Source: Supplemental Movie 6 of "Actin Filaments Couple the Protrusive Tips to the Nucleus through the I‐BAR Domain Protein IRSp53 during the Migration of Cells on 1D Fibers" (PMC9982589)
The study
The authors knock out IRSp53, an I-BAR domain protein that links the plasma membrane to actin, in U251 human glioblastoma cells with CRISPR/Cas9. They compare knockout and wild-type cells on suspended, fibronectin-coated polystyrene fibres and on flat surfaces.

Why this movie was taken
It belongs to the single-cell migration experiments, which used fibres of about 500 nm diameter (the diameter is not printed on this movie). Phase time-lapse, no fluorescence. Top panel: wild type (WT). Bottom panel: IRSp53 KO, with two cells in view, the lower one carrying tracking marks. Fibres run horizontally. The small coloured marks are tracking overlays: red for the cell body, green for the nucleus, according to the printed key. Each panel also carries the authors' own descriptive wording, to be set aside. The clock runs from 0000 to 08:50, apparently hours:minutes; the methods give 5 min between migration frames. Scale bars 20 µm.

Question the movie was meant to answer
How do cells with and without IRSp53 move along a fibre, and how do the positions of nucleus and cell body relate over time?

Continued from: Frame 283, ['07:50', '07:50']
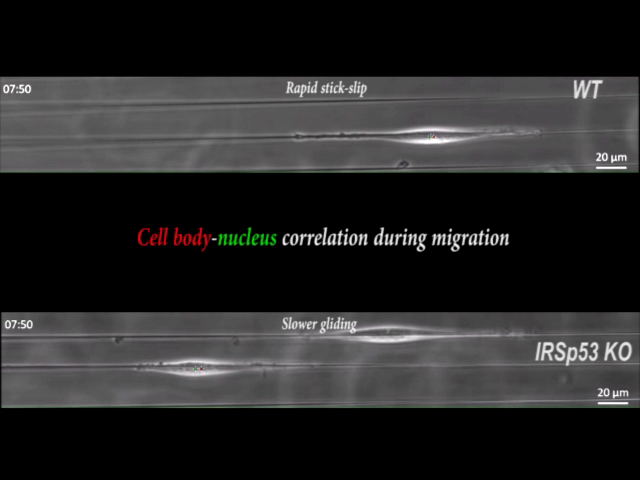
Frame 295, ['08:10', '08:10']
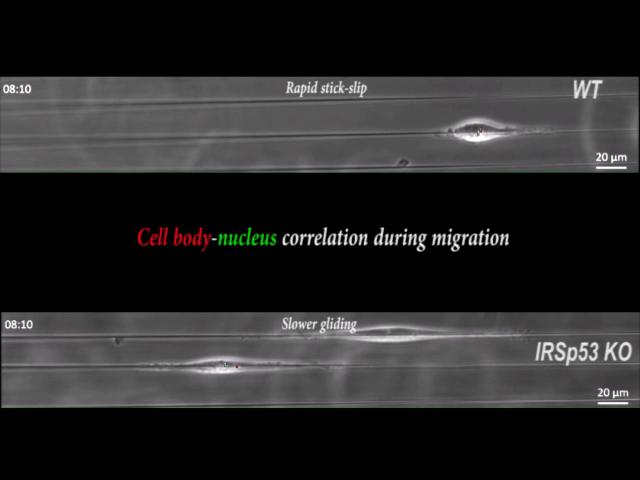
The wild-type cell releases the stretch it had built up, in two steps. By 08:00 its left, rear end has withdrawn about 45 µm into a knotted process while the body moves only 1 to 2 µm. By 08:10 that end comes in roughly another 50 µm, the body jumps about 30 µm right past the still neighbouring particle, and a thin right process reaches farther. As around 02:50, slack in the rear process is probably taken up before contraction hauls the body toward surviving front adhesions, though active retraction is possible. The right tip first lost about 10 µm, so front grip also slipped briefly. The nucleus stays within about 3 µm of the body mark.

The tracked knockout cell glides right by about 20 to 23 µm without an abrupt release, its right process lengthening. The nucleus follows almost step for step, trailing by 5 to 7 µm, so it is clearly carried along. Thus the knockout can approach wild-type speed briefly. The other knockout body stays put.

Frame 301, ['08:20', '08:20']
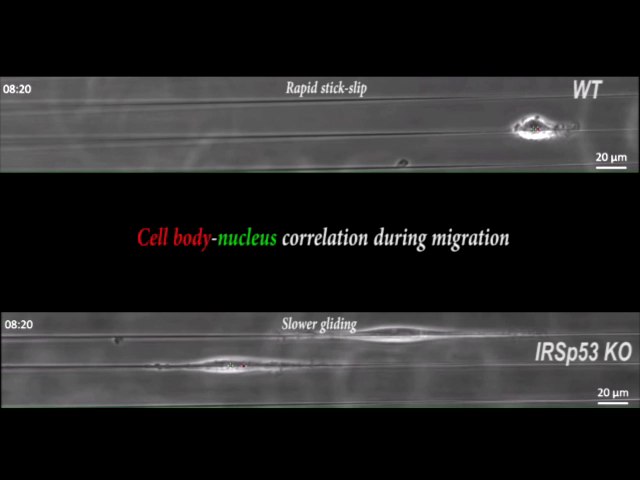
The wild-type cell completes its release, leaving almost no rear attachment. Its left end comes in by about 40 µm and the body jumps roughly 36 µm further right past the still neighbouring particle, while the right tip gains about 15 µm. The cell shortens from nearly 80 to about 45 µm, much as at 07:00. The remaining rear adhesions probably failed while the front held, letting actomyosin contraction carry the body onto the front process, though active retraction is possible. Dark rounded bulges return on the compact body and the front process looks crumpled, probably blebs and surplus membrane. The nucleus trails the body mark by only about 3 µm, so it makes this long jump with the cell.

The tracked knockout cell's body creeps about 4 to 5 µm right and its nucleus about 3, leaving a gap of 8 to 9 µm without any release. The other knockout cell's right process reaches about 10 µm farther and its left one appears to recede, but its body shifts only a few micrometres.

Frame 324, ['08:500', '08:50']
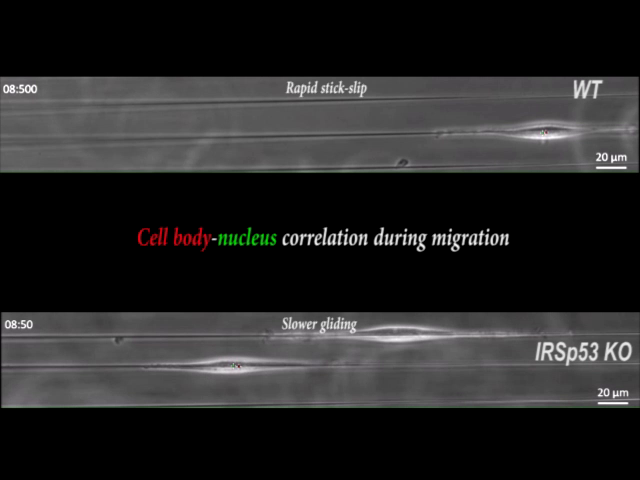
The wild-type cell respreads after its near-complete release and starts loading another cycle. Both processes extend from the compact body, taking it from about 45 to at least 130 µm, the leading tip now at the edge of view. Its bulges fade as it lengthens, again consistent with surplus membrane feeding extension. The rear gains about 22, then 15, then 13 µm per 10 minutes, perhaps as tension rises. The body advances only about 6 µm right, so adhesions at both ends probably pull in near balance; neither lets go. The nucleus stays within about 3 µm.

The tracked knockout cell stays nearly in place. Its body mark slips back about 9 µm by 08:40 and partly recovers, while its nucleus shifts only a few micrometres; their order swaps, then the gap settles near 4 µm. Overall, wild type alternates large stretches, releases and smooth phases with a closely following nucleus, while the knockout moves more gently with a looser, variable offset. One tracked cell each cannot establish that IRSp53 loss is the cause.

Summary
Each glioblastoma cell grips a thin fibre mainly along one axis, so migration becomes a tug-of-war between its two ends. Protrusion, probably actin-driven, lengthens the processes; contraction, probably actomyosin, moves the body toward whichever adhesions survive. On similar fibres, adhesion clusters do gather at the two poles of spread cells (PMC9443471), but neither actin nor adhesions are labelled here.

The wild-type cell repeatedly stretched and released. It lengthened to about 155 µm by 50 min, slipped at its right end, then lost its left end and jumped right by 01:29. It stretched to about 155 µm again by 02:39, then lost its rear by 02:50–03:00. It moved smoothly until 03:50, lost its front at 04:00, slipped back again from 04:50 and travelled left until 06:30. Further releases at 06:39–07:00 and 08:00–08:20 carried it right, before it respread by 08:50. Its body ended roughly 135 to 145 µm from its start.

The tracked knockout cell stayed elongated. It shifted slightly left until 02:10, drifted right until 04:50, left until about 07:20, then partly back. Its body mark ended about 10 µm and its nucleus about 20 µm from where they began. The other knockout cell mostly reshaped its processes.

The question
The movie answers partly. The wild-type cell moves through large stretches and abrupt releases (01:29, 03:00, 04:00, 05:00, 07:00, 08:20), with body steps up to nearly 40 µm in 10 minutes and smooth phases between (03:00–03:40, 05:50–06:20). The knockout cell glides more gradually, its largest body step about 16 µm, and also reverses, sometimes matching wild-type speed in smooth phases (06:10).

The wild-type nucleus usually stays within 3 µm of the body mark, lagging about 5 µm at 04:00; the separation averages about 2 µm. The knockout separation averages about 5 µm, from near zero (05:10) to about 11 µm (01:29), and the nucleus often follows late. Ten-minute steps of nucleus and body correlate at about 0.98 in the wild type and 0.8 in the knockout, though the larger wild-type steps help its figure. That fits looser coupling, but asymmetric processes can also shift the body mark. With one tracked cell per genotype, the movie cannot attribute these differences to IRSp53 loss.

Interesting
1. Rounded bulges appear when the wild-type cell shortens (04:00, 05:10, 07:00, 08:20) and fade as it respreads. They may be blebs or folds storing surplus membrane for the next extension; cells that round up rapidly after detachment do store excess surface in bleb-like protrusions (PMC4807848). The timing is clear, the identity moderately likely. Membrane and actin labels with tension measurements would test this.

2. In two wild-type releases, the rear process withdraws about 35–45 µm before the body moves much (02:50 then 03:00; 08:00 then 08:10). Slack or friction around the body may delay force transfer. The order is clear at this sampling, the mechanism uncertain. Faster imaging of adhesions and myosin, plus laser cutting of a process, would help.

3. Either wild-type end can fail, including one recently advancing (01:29, 04:00), and this often reverses travel. Relative adhesion strength may set direction more than stable polarity does. I am moderately confident. Paxillin imaging with fibre-deflection force measurements, or local adhesion disruption, could test it.

4. The tracked knockout cell shows short projections off the fibre, up to about 10 µm, at its leading tip: on the right at 03:40–04:00, then on the left at 05:30–06:20 after it reversed. They may be brief lateral protrusions formed without IRSp53, and could mark the front. They are clearly visible, but their identity is uncertain in phase images. Faster imaging with a membrane label in both genotypes would show whether their number or lifetime depends on IRSp53.

